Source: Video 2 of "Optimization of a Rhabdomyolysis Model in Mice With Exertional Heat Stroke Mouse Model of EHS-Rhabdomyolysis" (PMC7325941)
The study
The authors set up a mouse model of exertional heat stroke (EHS; forced running at 39.5°C, 65% humidity) in male C57BL/6 mice and compare it with classical heat stroke (CHS; same heat, no running), sham heat exercise (SHE; running at 27°C) and sham heat rest (SHR; resting at 23°C), examining muscle and kidney.

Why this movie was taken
It is one of four intravital 2-photon movies, one per group, of exposed calf muscle in an anaesthetised wild-type mouse. The file does not say which group this is; SHE would fit the order in which the paper lists the videos, but this is unsure. Green is Fluo-4, a calcium indicator (brighter when intracellular calcium is higher), given by tail vein, at 6 h after onset in heat stroke mice. Red is rhodamine B-dextran, labelling blood vessels. Single panel; scale bar 10 µm, axes in µm; printed clock 0 to 10 min 43 s, about 5.4 s per frame.

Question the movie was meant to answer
What is the level of calcium signal in the skeletal muscle of a mouse from this group, and does it change during the recording?

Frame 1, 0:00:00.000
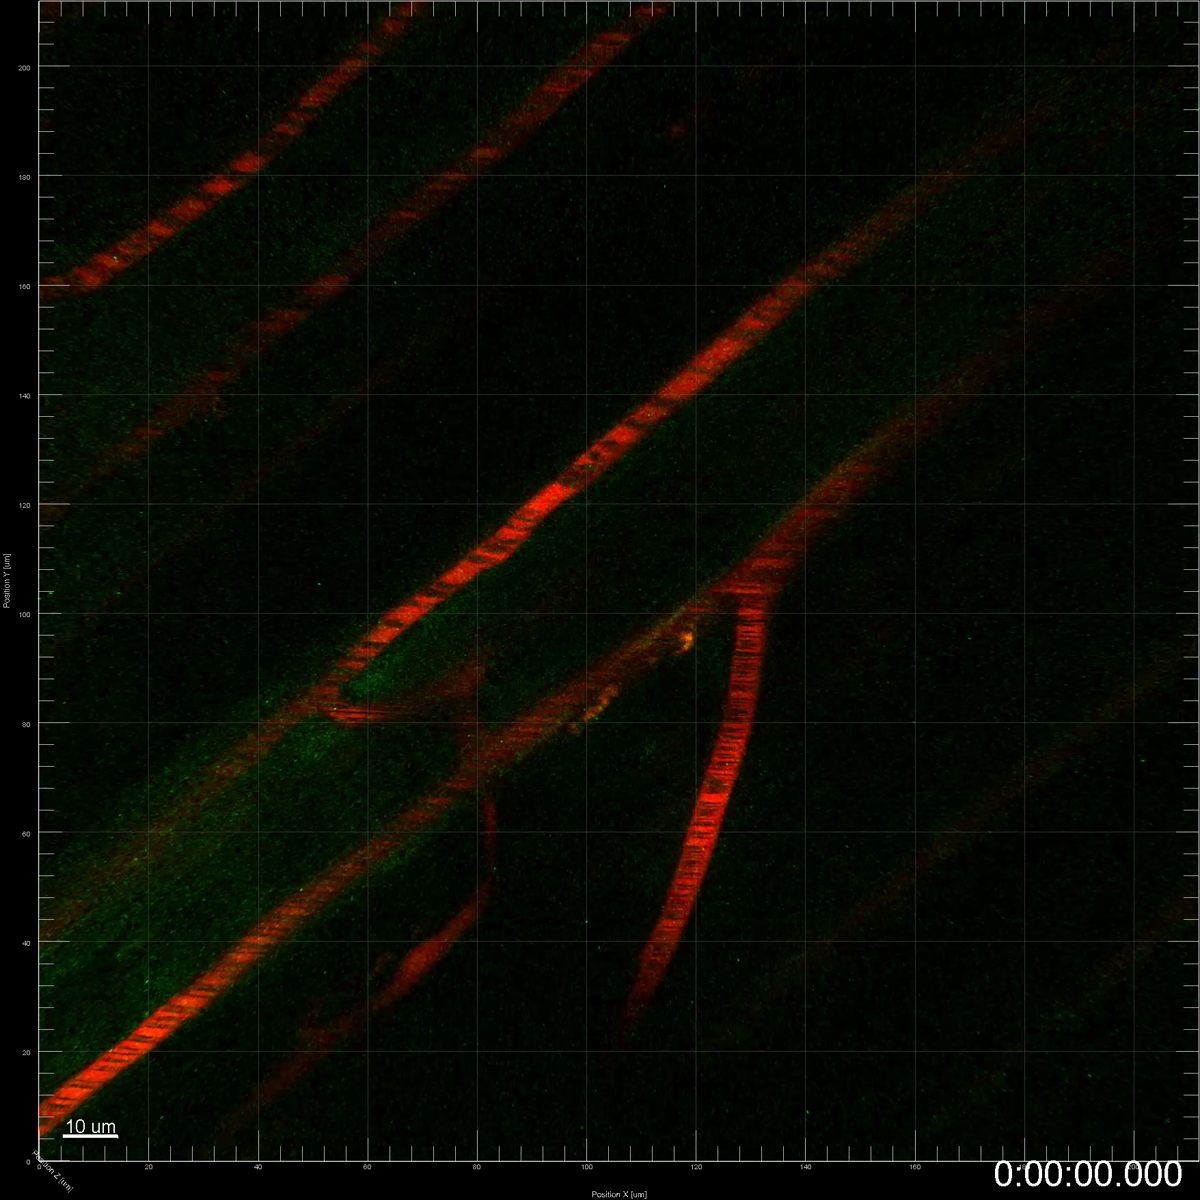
The calf muscle is a bed of long parallel fibres supplied by capillaries that run along them and join through short cross-branches. A resting fibre keeps cytosolic calcium very low, around 100 nM in other work: SERCA pumps load it into the sarcoplasmic reticulum, and RyR1 channels release it in brief pulses to trigger contraction. Heat and exertion can make RyR1 leak or exhaust the ATP that fuels the pumps, and sustained high calcium then activates proteases and damages the fibre. Fluo-4 is here to show whether these fibres have lost that control.

At the start, the fibres look quiet. Fluo-4 is barely above background in most of them. One fibre segment, lying between two long capillaries, is modestly brighter, with two oval spots about 5 by 10 µm on either side of a capillary branch point. The spots have the size of muscle nuclei and may be that, but nothing here marks nuclei. Because Fluo-4 is not ratiometric, the brighter segment could mean slightly higher calcium, better dye loading or a fibre nearer the focal plane.

The capillaries are perfused: red cells exclude the dextran and appear as dark bands, whose fine repeated striping fits cells moving during the scan. Dextran is largely confined to the vessels, with no obvious leak. Small granular bodies beside one capillary carry both signals, and are probably autofluorescent perivascular cells such as macrophages. Low calcium fits an unstressed or mildly stressed muscle, but one frame cannot identify the group.

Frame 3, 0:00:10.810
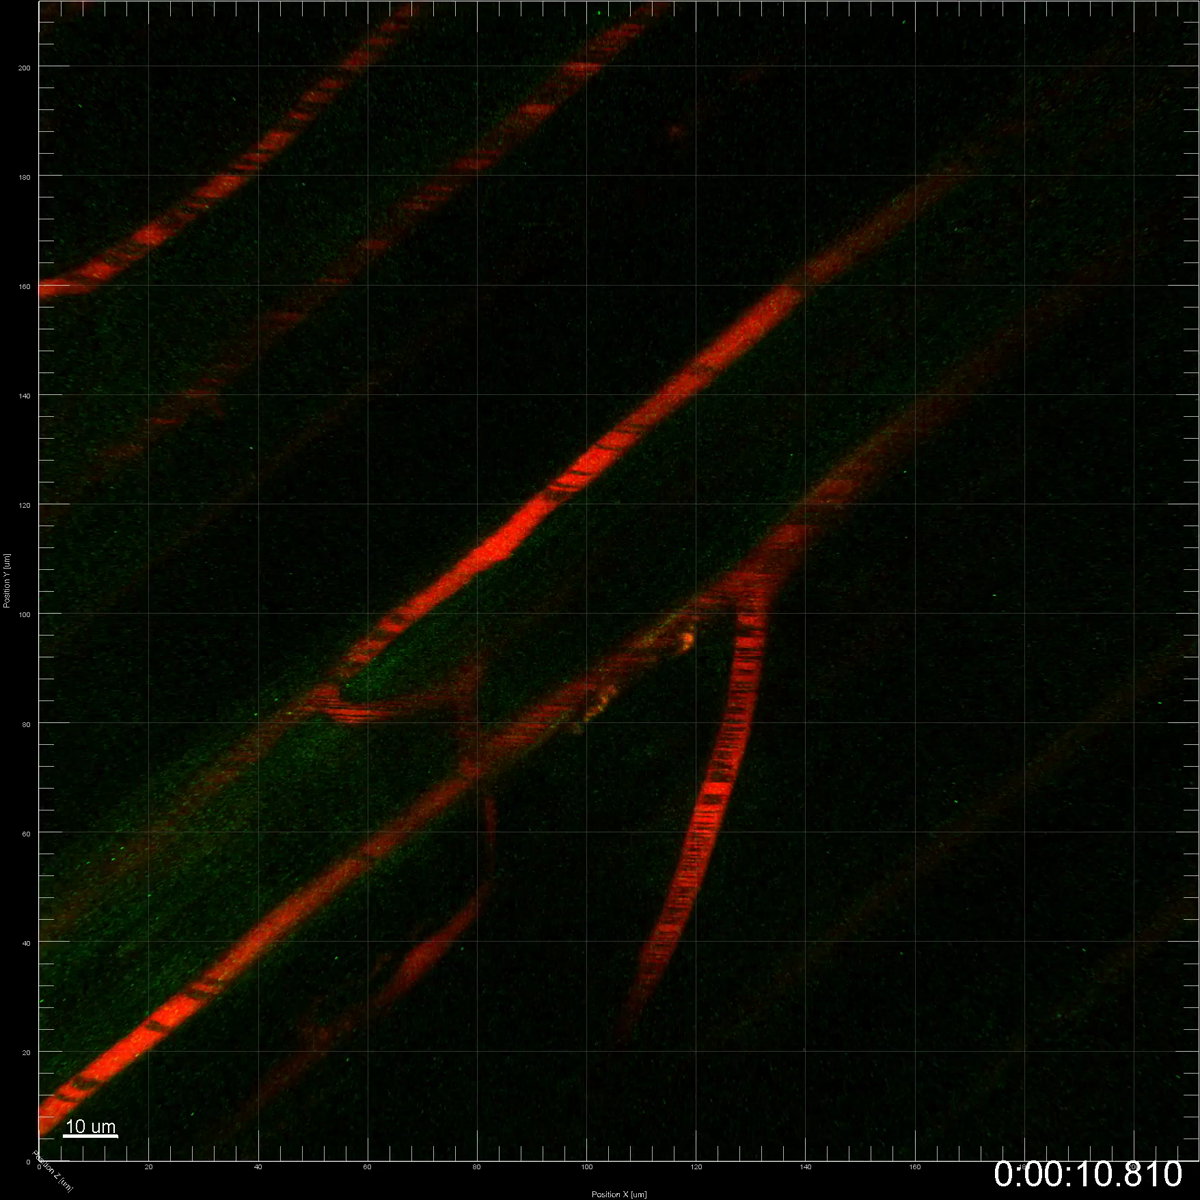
Blood keeps flowing through the capillaries while the fibres hold their calcium steady. The pattern of red-cell shadows is rearranged in every well-focused capillary at each scan, so the cells are moving, which strengthens the earlier reading from the striping. At 5.4 s per scan, individual cells cannot be followed, and neither speed nor direction can be read off.

Red cells also arrive unevenly. Two of the long capillaries, closely packed with shadows at the start, now carry long stretches of dextran-filled plasma with only a few cells, while the steep side branch remains densely striped. Such spacing is common in healthy muscle, where cells and plasma divide unequally at branch points; here it is probably a momentary fluctuation rather than a loss of perfusion.

Fluo-4 stays low, and the faint patch near the branch point neither brightens nor spreads, so no calcium transient or wave is evident at this sampling rate. The granular bodies stay put beside their capillary, as expected of tissue-resident cells.

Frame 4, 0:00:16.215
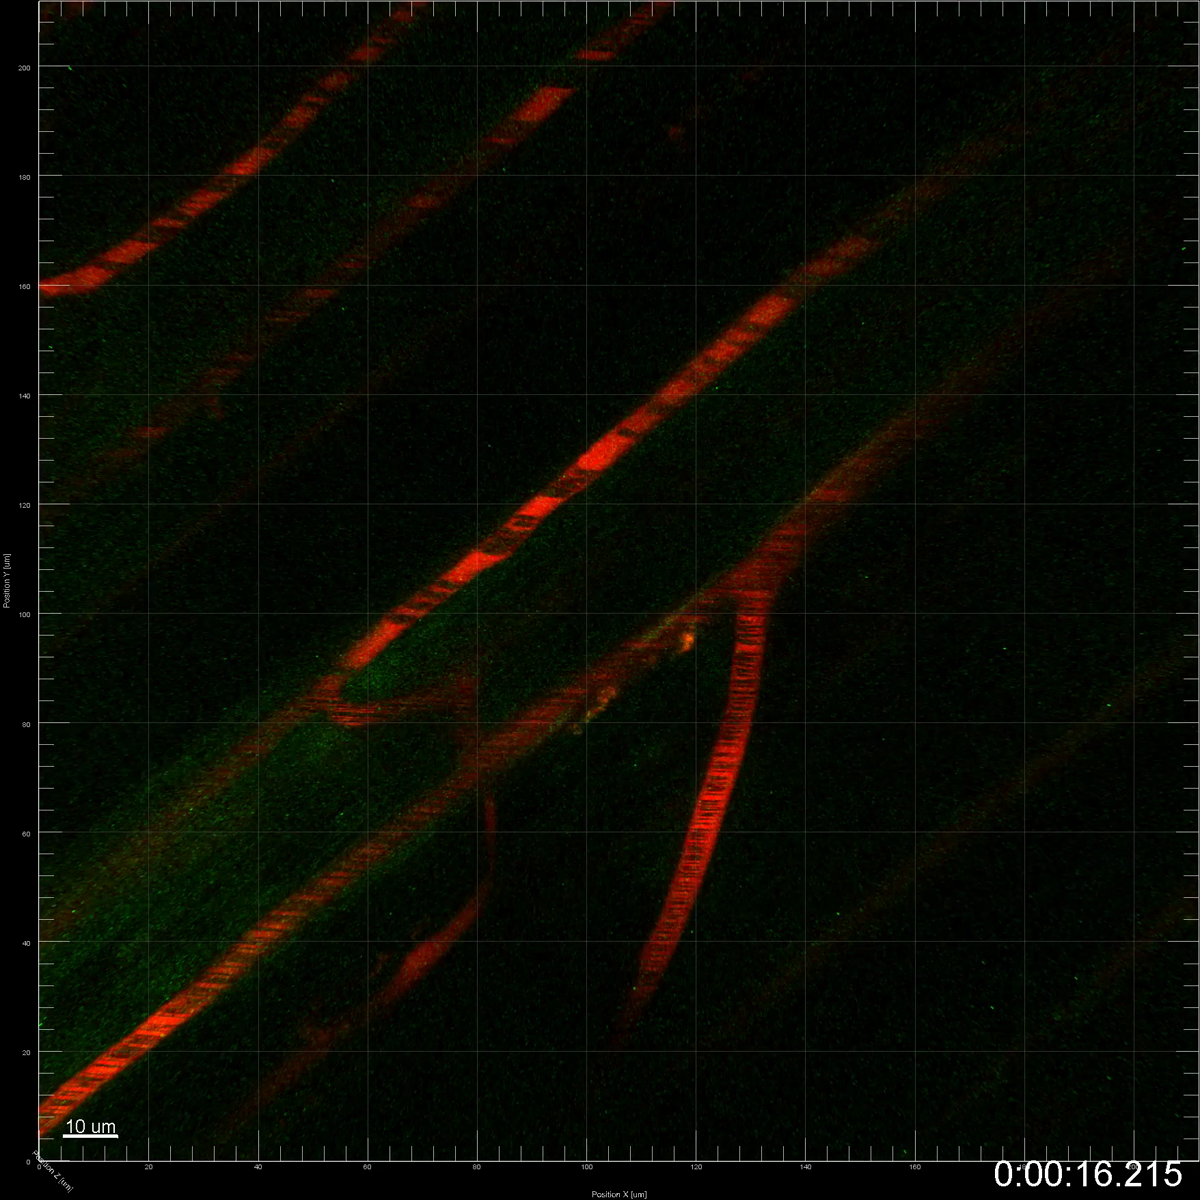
Red cells have returned to the two long capillaries that were mostly plasma one scan ago. The lower one is now finely striped with shadows along much of its length, and the central one carries cells alternating with short plasma gaps. Refilling within about 5 s supports the earlier reading of a passing fluctuation in red-cell supply, and argues against a lasting blockage in either vessel. Uneven splitting of cells at upstream branch points is the likely cause, though those branch points cannot be identified here.

The thin connecting capillary below the lower vessel behaves differently: its dextran stays smooth and nearly unchanged, with no clear cell shadows. It may be carrying mostly plasma or flowing slowly, but it is dim enough that poor focus could hide the cells.

The fibres do not respond to these swings in red-cell delivery. Fluo-4 remains low, with the same faint patch near the branch point, so calcium handling looks steady over this short interval.

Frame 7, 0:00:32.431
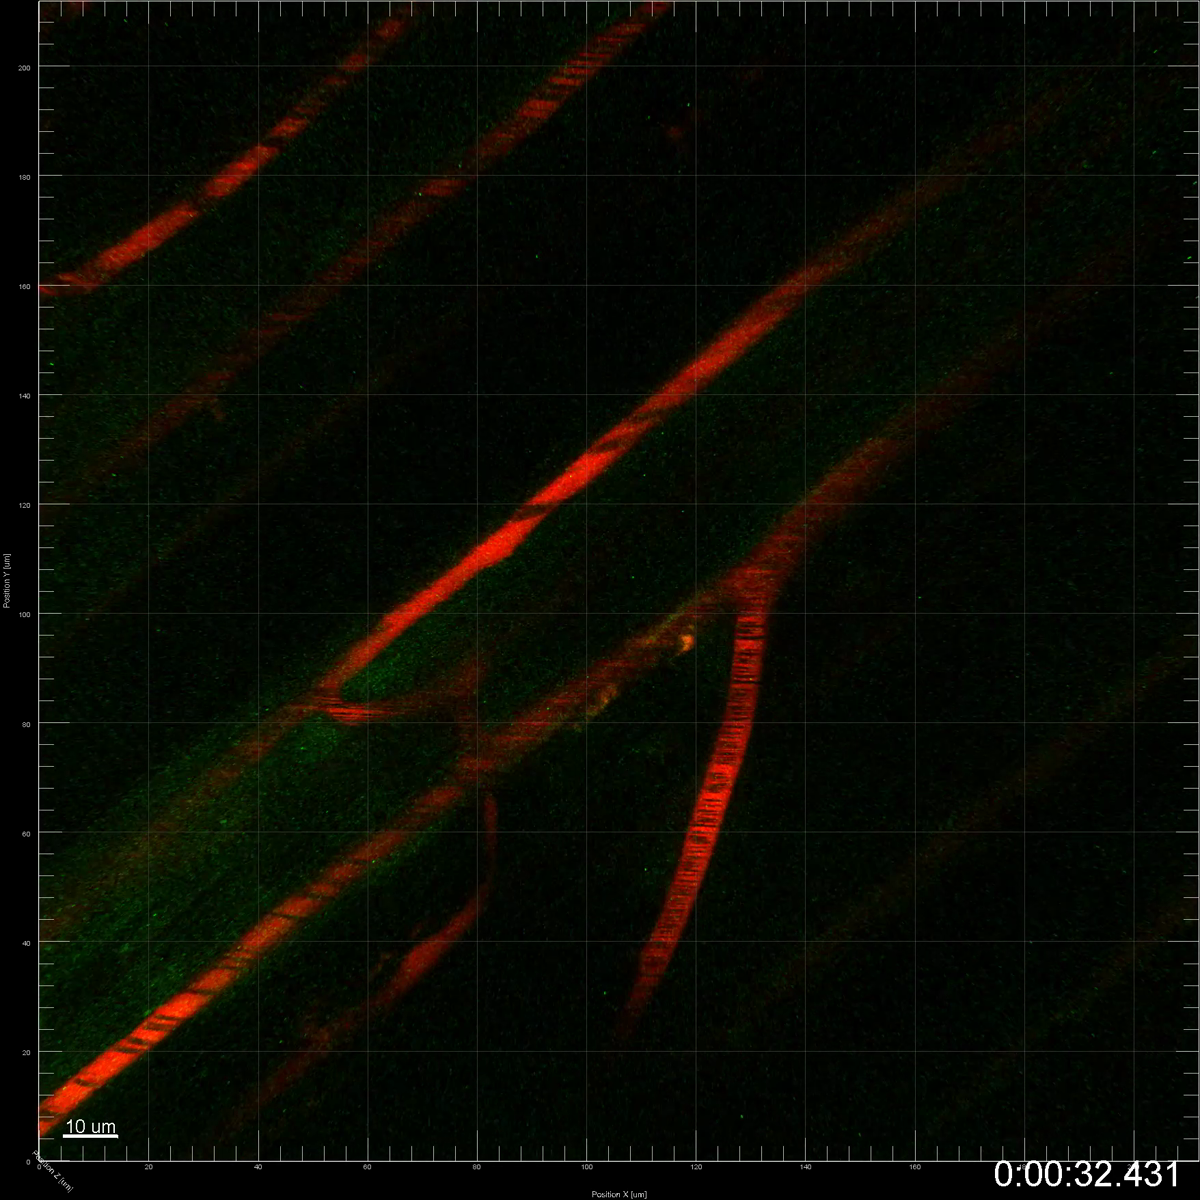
Red-cell supply keeps fluctuating while the fibres hold their calcium low. The central capillary first fills with closely spaced cell shadows, then within a single scan turns mostly to plasma with only a few cells left. The lower capillary also ends the interval with wider plasma gaps. This repeat of the earlier emptying fits ordinary uneven spacing of cells in a perfused network, with no vessel staying blocked.

The steep side branch keeps its fine striping throughout, so its flow is sustained. I would soften the earlier comparison, though: stripe spacing also depends on cell speed and on the vessel's angle to the scan, so dense stripes do not prove that this branch carries more cells.

Fluo-4 shows no transient, wave or upward drift, and the faint patch near the branch point is unchanged. Release and re-uptake of calcium are therefore probably balanced, although brief twitch-like pulses could fall between scans. Dextran still shows no obvious leak from the capillaries.

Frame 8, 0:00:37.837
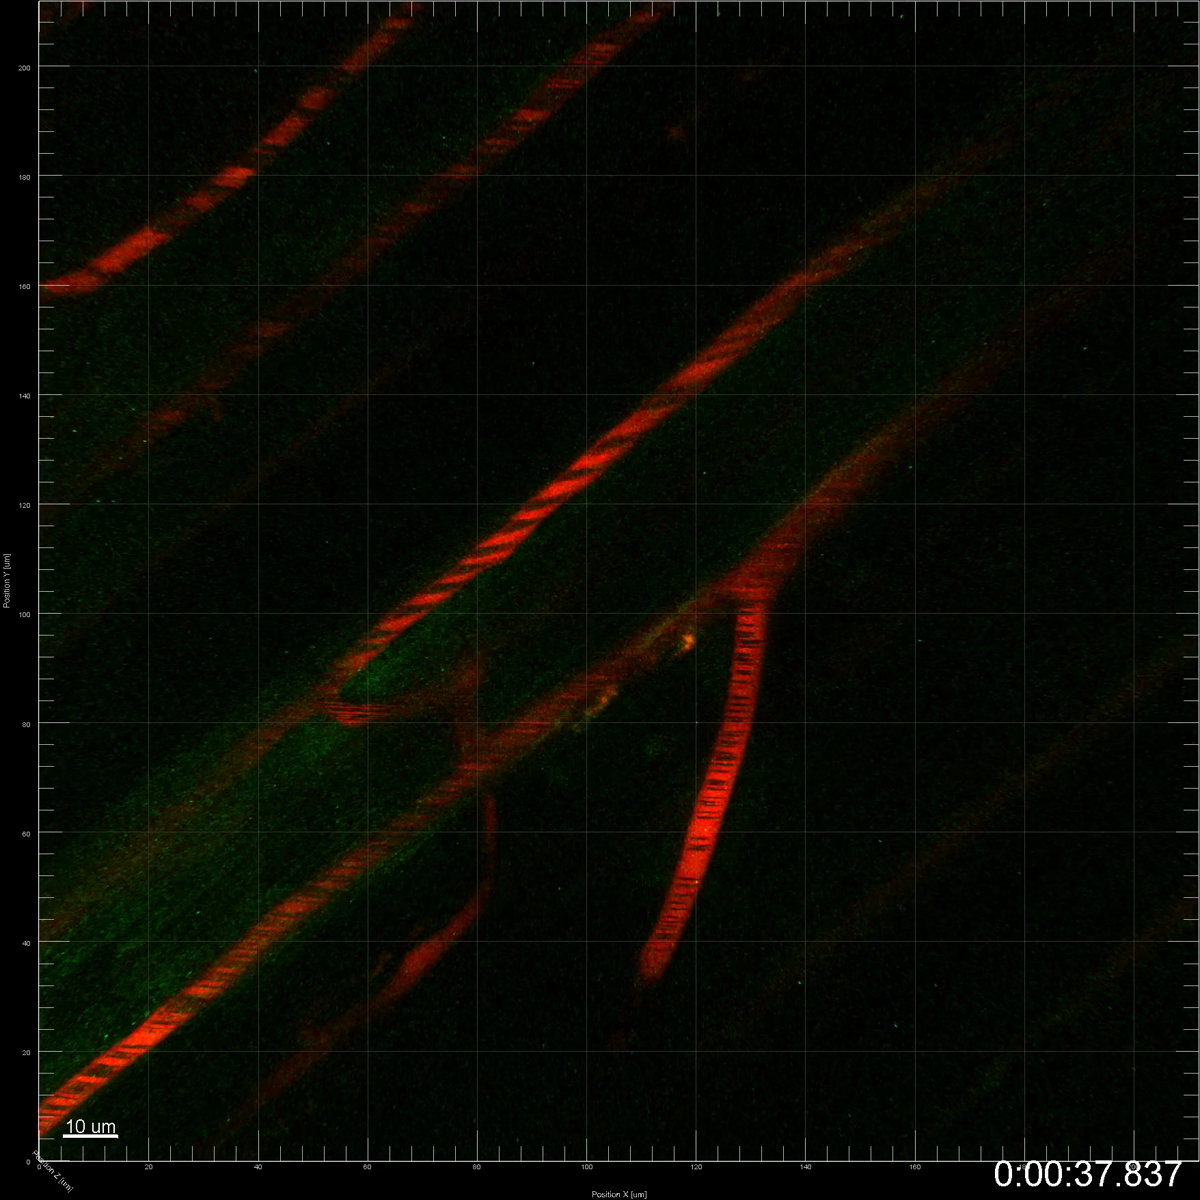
The central capillary takes up a new train of red cells, which pass in single file. Where it was mostly plasma one scan ago, it now carries evenly spaced slanted shadows along most of its focused length. The lower capillary goes from wide plasma gaps to close, fine striping, and the upper capillary also carries more shadows between its plasma segments. Several vessels refilling within one scan suggests a brief shared rise in red-cell supply, perhaps from a common feeding arteriole, but chance could produce the same match.

The steep side branch stays striped, with somewhat more plasma between shadows midway along it. The thin connecting capillary is still smooth, so whether red cells pass through it remains unresolved.

The fibres show no matching calcium response: Fluo-4 stays low, and the faint patch by the branch point varies no more than the scan-to-scan noise. Calcium handling therefore still looks steady despite uneven red-cell delivery.

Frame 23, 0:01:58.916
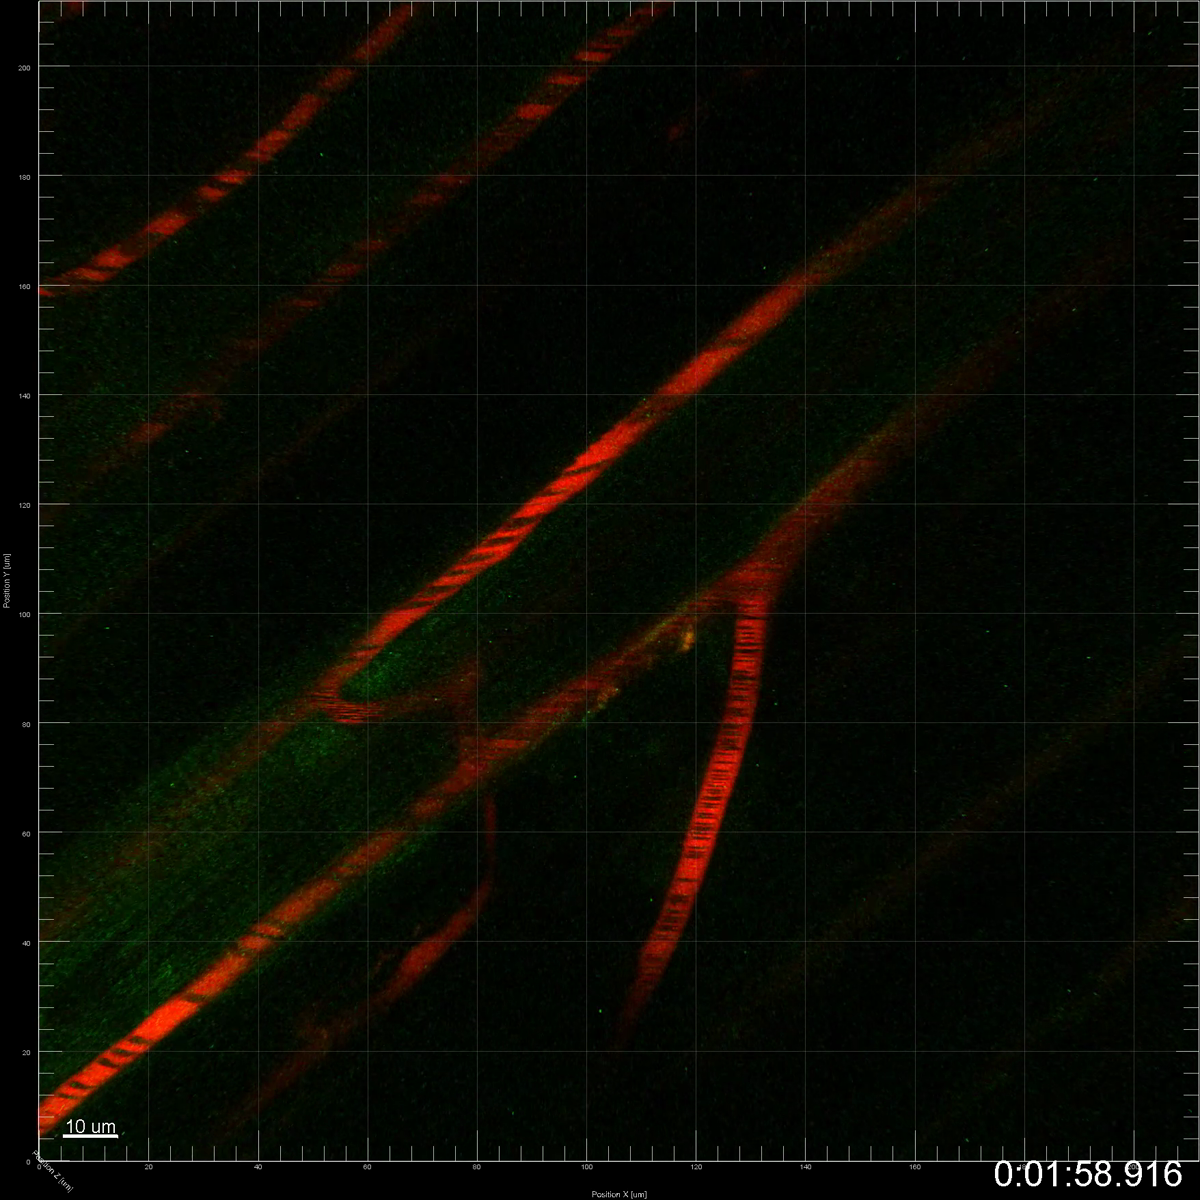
The brighter fibre begins a very slow rise in Fluo-4 over these 80 s while red cells keep passing unevenly through the capillaries. Its displayed signal gains about 5%, too little to see by eye, while the darkest fibres stay flat. There is no wave and no spread, so this is far from a calcium transient. A small gain in calcium, continuing dye loading or a slight focus shift would all look like this, and it would be early to call it overload. The capillaries keep their positions along the fibres, so no lasting contraction is evident.

The lower capillary ends with long plasma stretches and few cells, while the upper one carries regularly spaced shadows and the steep side branch stays densely striped. This mismatch weakens my suggestion of a shared rise in red-cell supply and favours local splitting at branch points.

The thin connecting capillary remains smooth, with its brighter segment in the same place, which still fits plasma flow, slow flow or cells hidden by poor focus. Dextran shows no obvious leak.

